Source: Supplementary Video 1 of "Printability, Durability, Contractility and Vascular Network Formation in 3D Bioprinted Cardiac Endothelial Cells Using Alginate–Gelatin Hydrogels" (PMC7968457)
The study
The authors extrude alginate 4%/gelatin 8% hydrogel, with or without cells, into small patches (10 × 10 × 0.4 mm), crosslink them with calcium chloride, keep them in culture for up to 28 days, and assess how they print, last and support cells.

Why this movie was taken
It belongs to the light-microscope monitoring of patches containing vascularised cardiac spheroids, made from mixed heart cells of neonatal C57Bl/6 mice (about 40 spheroids per patch). The recordings are phase contrast (Olympus CKX53), with no fluorescent marker; a title card says 4x. Patches or pieces of patch lie in medium, with other hydrogel in the well for comparison. Text cards separate the clips. Appendix clips show control patches with and without movement applied from outside to the microscope. The text describes the footage as real time; the age of the patch in each clip and a scale are not given.

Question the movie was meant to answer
Is there any movement in the spheroid-containing patches that differs from that of nearby hydrogel and of the controls, and if so, what is its pattern and rate?

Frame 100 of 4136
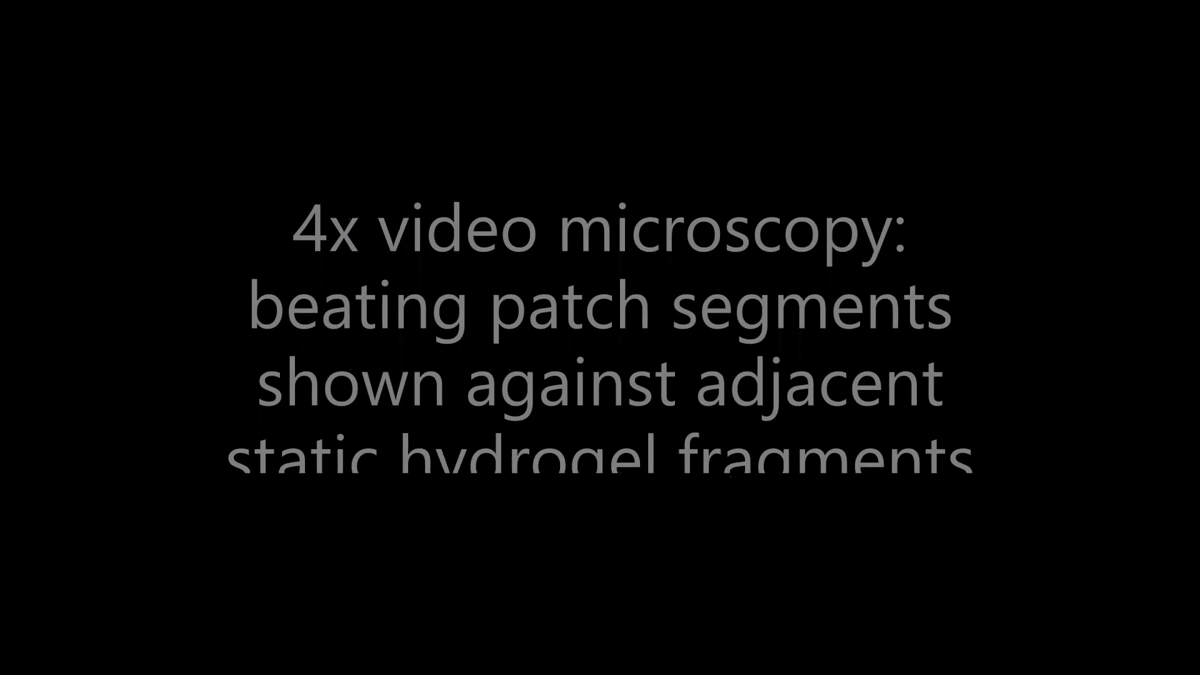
The system is a soft alginate/gelatin patch carrying about 40 vascularised cardiac spheroids, each a cluster of mixed neonatal mouse heart cells: cardiomyocytes that can contract, with endothelial cells and fibroblasts probably supporting them. In neonatal cardiomyocytes generally, spontaneous depolarisation opens calcium channels, calcium released from the sarcoplasmic reticulum triggers actin–myosin shortening, and gap junctions spread the signal so that a spheroid twitches as a unit. The calcium-crosslinked alginate is passive; it can move only if cells pull on it or something outside pushes it. For a whole piece of patch to move, spheroids must grip the gel, probably through integrins binding gelatin, since unmodified alginate offers mammalian cells little adhesion, and their force must overcome the gel's stiffness.

The experiment asks whether cell-laden patch moves rhythmically while neighbouring hydrogel stays still. That neighbour is an internal control, because stage vibration or flowing medium should tend to move both, although a loose or differently anchored piece could respond differently.

No tissue is visible yet: this frame holds only a title card, which announces "beating patch segments" against "static hydrogel fragments". That is the authors' interpretation, so the contractile state of the spheroids remains unknown until the clips show it.

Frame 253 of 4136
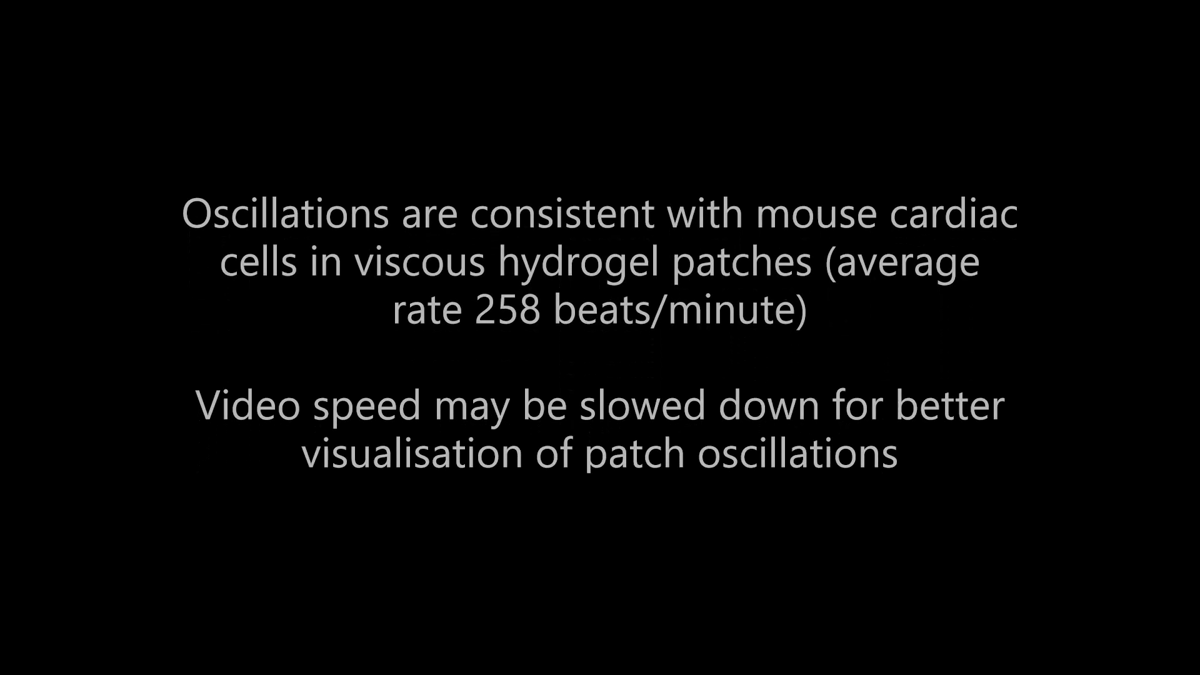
No tissue has appeared yet, but the authors' card now gives a testable claim: patch oscillations averaging 258 per minute, which they call consistent with mouse cardiac cells. That is about 4.3 per second, or some 230 ms per cycle. If cardiomyocytes drive it, each cycle must fit calcium release, shortening, calcium reuptake (mainly by SERCA) and relaxation, while the gel recoils quickly enough to be ready for the next pull.

A living mouse heart beats faster: in conscious FVB/N pups it runs at about 425 per minute two days after birth and about 725 by two weeks (PMC2936334). Isolated neonatal cardiomyocytes, without nerves and hormones, often beat more slowly and less regularly. The rate is therefore plausible but brisk for culture. It does not identify the source, because vibration or sloshing medium can also oscillate at a few hertz.

The card's remark that the video may be slowed probably addresses the viewer, since the footage is described as real time.

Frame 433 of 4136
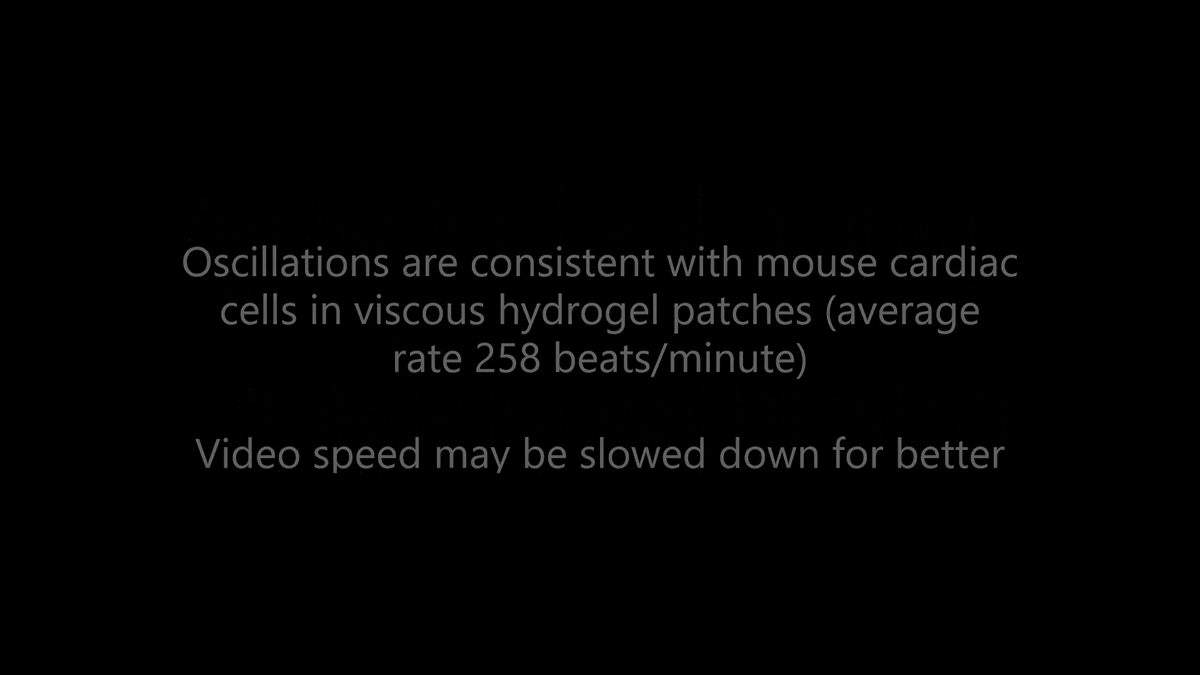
The spheroids and gel are still unseen: the same text card is fading out, so this interval adds no evidence about contraction or its rate.

The card's word "viscous" does matter for what to expect. Alginate/gelatin gel is viscoelastic. Uncrosslinked gelatin largely melts near 37 °C, so the calcium-linked alginate probably carries most of the elastic load, and it generally softens as culture medium draws calcium out. A softer patch would be easier for cardiomyocytes to deform, but viscous losses and drag from the medium would blunt each twitch at about four cycles per second.

If spheroids drive the motion, the gel should strain most around them, perhaps with a quick pull and slower recoil. A piece that shifts as a rigid whole would be harder to attribute to the cells, because a loosely held fragment can also be rocked from outside.

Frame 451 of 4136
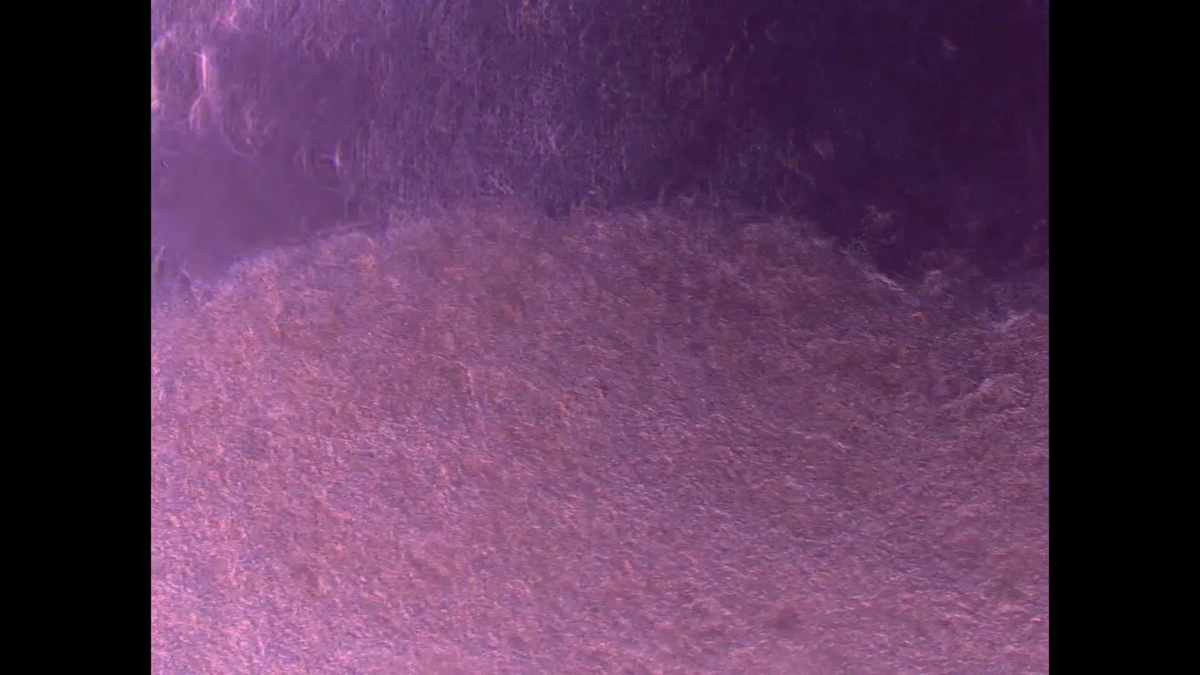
The patch system is now in view for the first time, as a dense, granular mass, probably a patch segment, with a rounded margin that frays along one flank. Beyond it lies darker, wispy material that could be neighbouring hydrogel or out-of-focus gel. The phase-contrast grain probably comes mainly from uneven alginate and gelatin, so it cannot be read as cells. The fraying could reflect cutting or handling, or erosion as calcium leaves the crosslinks.

No spheroid stands out as a compact, rounded body. About 40 spread through 100 mm² would average one per 2.5 mm², so few would be expected in a field, and the scattering gel or focus could hide them. Any contractile drive should therefore be sparse and local, and moving this whole mass would require the gel to carry force well beyond each spheroid.

A single view of the tissue cannot show beating. The frayed margin and the wispy material beyond it are useful landmarks for comparing motion next.

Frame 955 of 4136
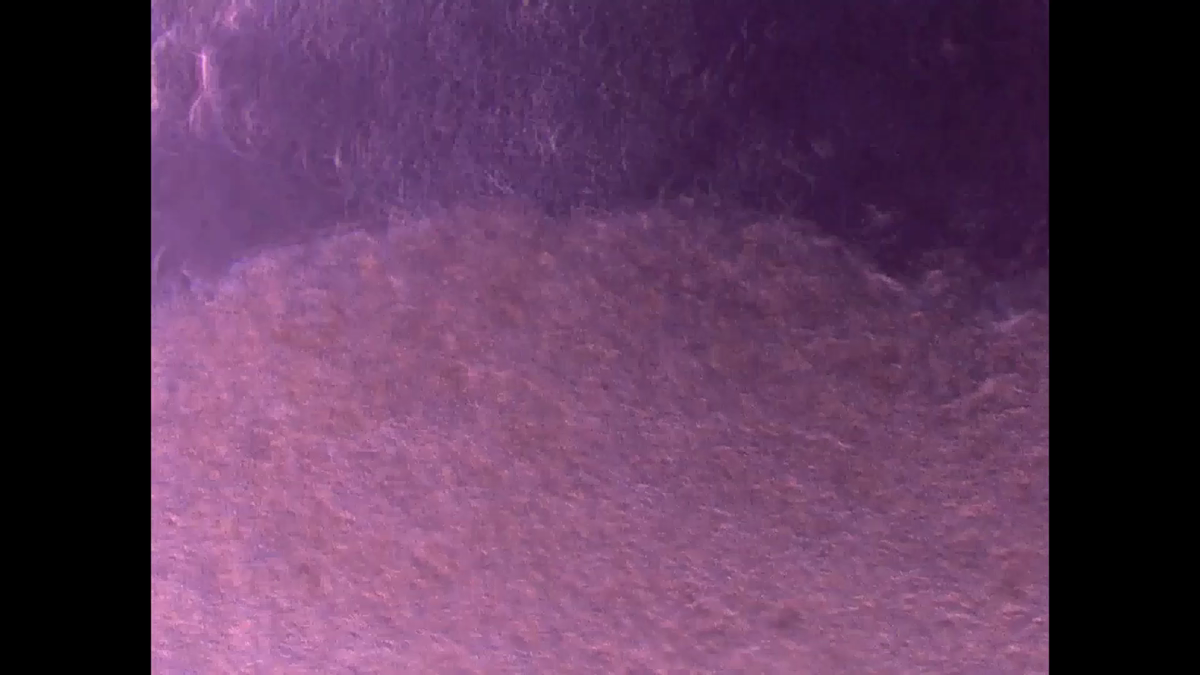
The patch is moving while the material beside it stays still. Its gel shifts back and forth along the line of the margin and returns to the same resting place, with no net shortening, creep or drift. The shift is small, about 0.3% of the field width at the rounded margin and 0.5% deeper in, and the frayed flank moves too. Material outside the margin holds to within a few hundredths of a per cent. The recovery is nearly complete, so the deformation is mainly elastic.

The grain is also smeared along the same line in some views, which fits gel moving fast enough to blur during an exposure, probably with some compression loss as well.

The authors' captions settle the anatomy: the dense mass is the edge of patch A, and the wispy material beyond it is outside the patch. Stillness there argues against a shaken camera or stage. Their conclusion that contractions are "intrinsic" still goes further than this control allows, because outside fragments stuck to the dish could stay put while medium rocked a looser patch. Cardiomyocytes could be driving the gel, but no point is seen to pull in its surroundings.

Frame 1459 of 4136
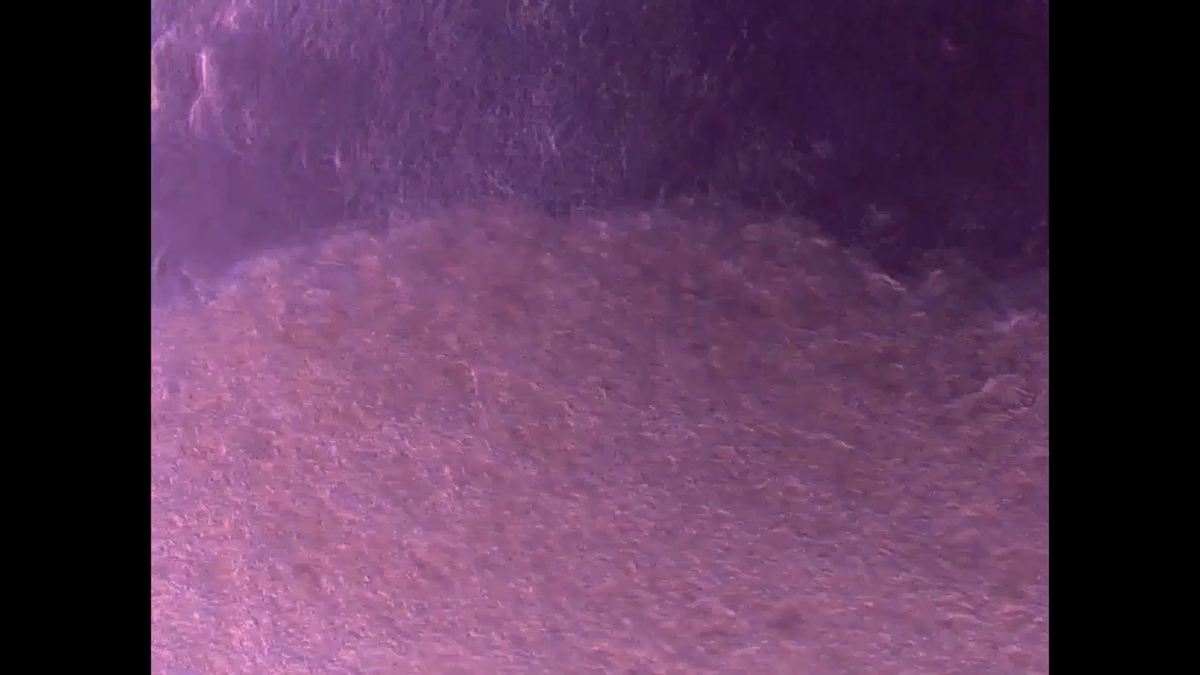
Patch A keeps moving to and fro along its margin, and the motion grows with depth into the gel: about 0.3% of the field width at the margin and 0.6% deeper in, with the widest excursions spanning about 1%. The bright fragment outside stays put. The gel therefore shears as it swings, as if held or shielded at its edge and freer inside, and it recoils each time, so its resting shape does not compact.

The grain alternates between crisp and smeared along the same line. That smear is directional, so it is probably motion blur from rapid sideways movement, with compression adding to it.

Neighbouring parts of the gel move together, with no convergence on a point as might be expected around one contracting spheroid, and no spheroid is recognisable. A contraction centre deeper in the patch, beyond the field, could drag this edge, but so could medium rocking a loosely held piece. The rate stays open: the compared views are about one reported beat apart if the video runs at about 30 frames per second (my assumption). A perfectly even 258 per minute would then look almost frozen, whereas the positions here vary irregularly.

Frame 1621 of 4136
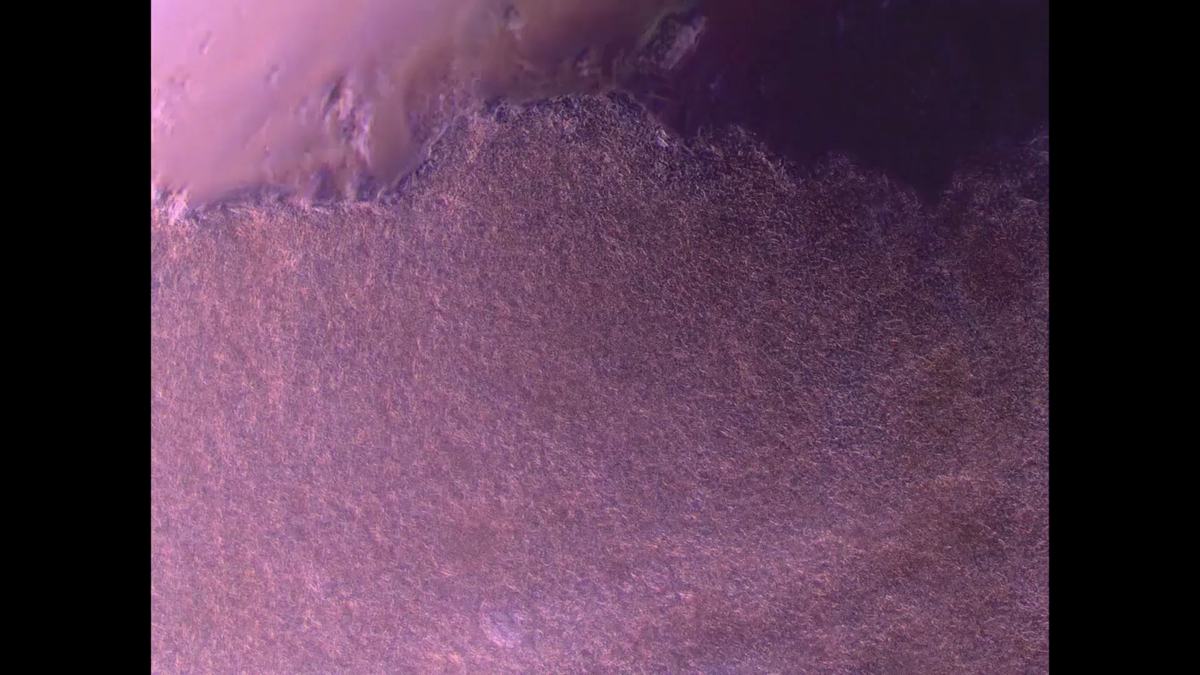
Patch A is still swinging along its margin when its clip ends, by about 0.2% of the field width at the edge and 0.35% deeper in, while the bright fragment outside does not move. Its grain is smeared along the direction of motion and then sharpens. That favours motion blur when the gel moves faster, and crisp grain when it slows. The outside reference makes camera shake unlikely, but it cannot tell cardiomyocyte pull from medium rocking the gel.

A different margin now replaces it, either another segment or another part of the same patch, so the new outline is not contraction or remodelling. This gel is finely and fairly evenly textured, with a ragged, notched edge. That could come from cutting, or from erosion as calcium crosslinks are lost. A faint, pale, rounded body lies deep in the gel, away from the edge. It could be an out-of-focus spheroid, but a bubble or gel defect would look similar without a cell marker. If it is a spheroid that pulls, nearby grain should move towards it and recoil, with less movement farther away; a single view cannot test that.

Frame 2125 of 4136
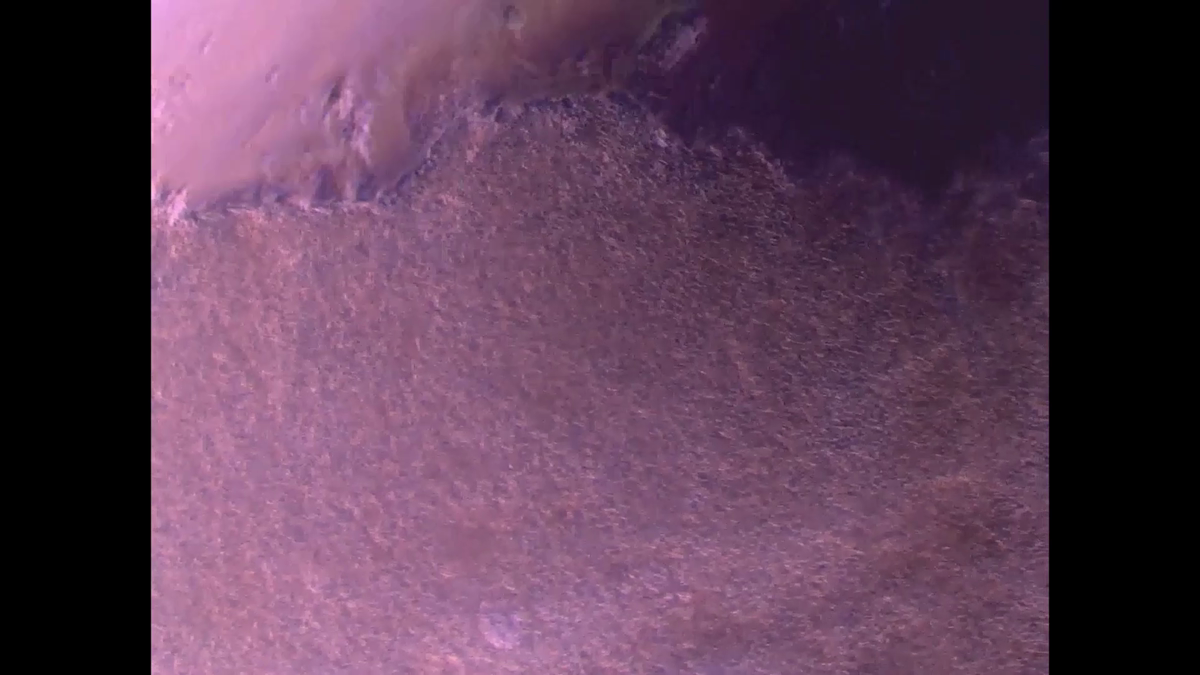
The second patch also moves while its surroundings stay still. Its gel jitters in both directions by about 0.2% of the field width, a little less at the notched margin, and the material outside moves several times less. It returns to its resting place, so there is no lasting pull. The movement is uneven in time: near the end of this stretch come its largest excursions, about 0.3%, and the grain blurs as they occur, so motion probably contributes to that blur.

The pattern is almost that of a rigid piece. All parts of the gel move together, and the pale body deep in it travels with its surroundings; gel on either side does not draw in. This body is therefore not acting as a visible contraction centre here. A distant spheroid could still tug the whole piece, but medium rocking a loose piece would look much the same.

The authors' caption identifies this as patch B, a different patch. Spheroids in separate patches share no gap junctions, so each patch should beat to its own pacemaker cells, probably at a somewhat different rate and out of step. A matching rate in both patches would therefore raise suspicion of a shared outside source, though similar cells at the same temperature could also beat alike.

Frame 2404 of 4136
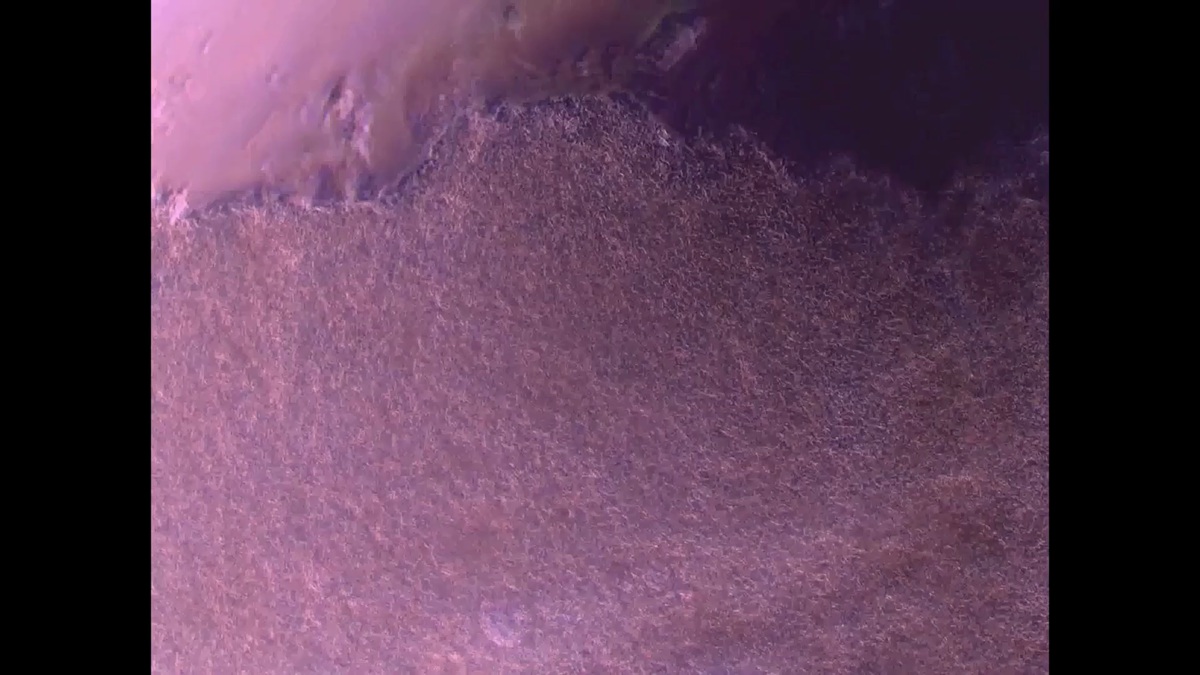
Patch B keeps jittering about the same resting position, by about 0.2% of the field width inside and somewhat less at its notched margin, while the fragments just outside barely move. The swings are irregular in size, and the grain is crisp again now that the largest have passed. The gel still shifts nearly as one piece, so no gathering of grain marks a pulling spheroid, and the elastic return leaves no compaction.

The authors' new caption says the contractions are "consistent with mouse cardiac cells". The patch does move against still surroundings, as they say, but near-rigid shifting is not specific to contraction. In general, a spheroid's pull should fade with distance through gel that contains few other contractile cells, so motion should be strongest near it. A source outside the field, or a patch loosely held to the dish, could hide that gradient. Stopping the motion with a myosin inhibitor such as blebbistatin, or matching it to calcium transients, would link it to cardiomyocytes far more firmly than its rate alone.

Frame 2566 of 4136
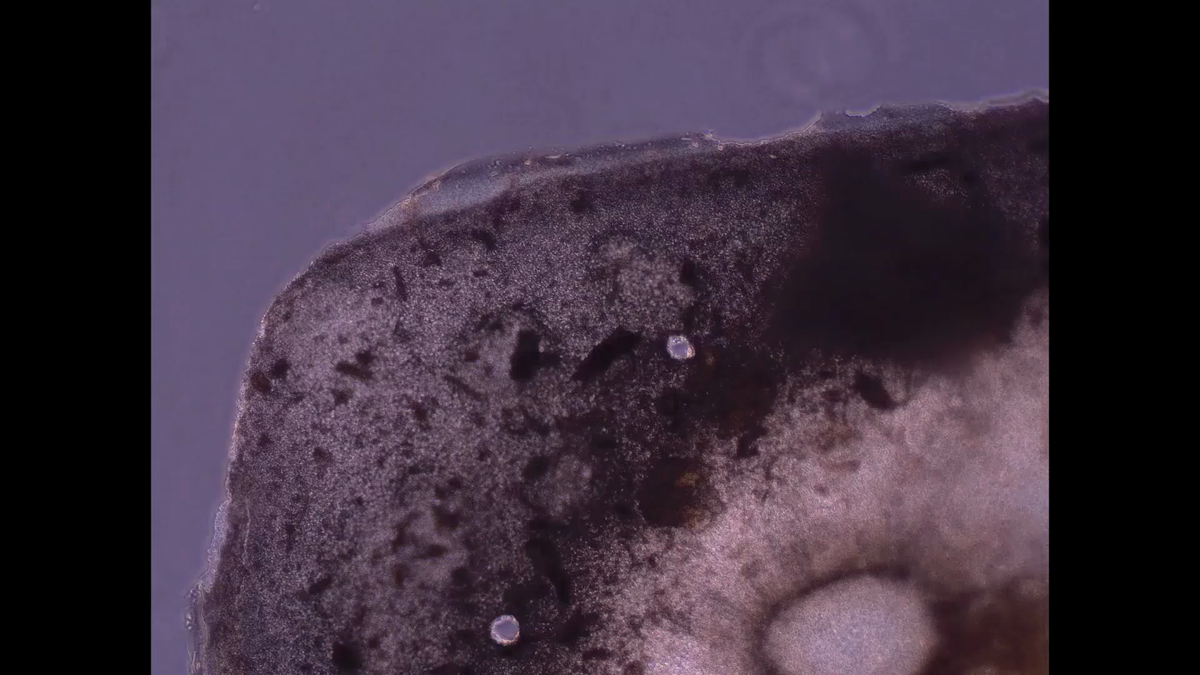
The comparison now moves to a control patch whose cells, according to the authors' card, are non-contractile. Such cells would lack the cardiomyocyte's rhythmic calcium cycling and working sarcomeres. In general, their actin–myosin stress fibres can still pull on a matrix, but usually over minutes to hours, so they should not produce beats at four per second. If this patch stays still under the same conditions, simply loading gel with cells would not explain any oscillation.

The control is not a perfect match. Its margin is smoother and mostly continuous, and its interior is more uneven, with dark clumps and a large pale oval that could be a pore in the print. The two small bright-rimmed bodies could be bubbles or rounded aggregates, and the granules cannot be assigned to cells without a marker. Differences in thickness, stiffness or anchorage could also change how it responds to vibration. A single view cannot yet confirm that it is static.

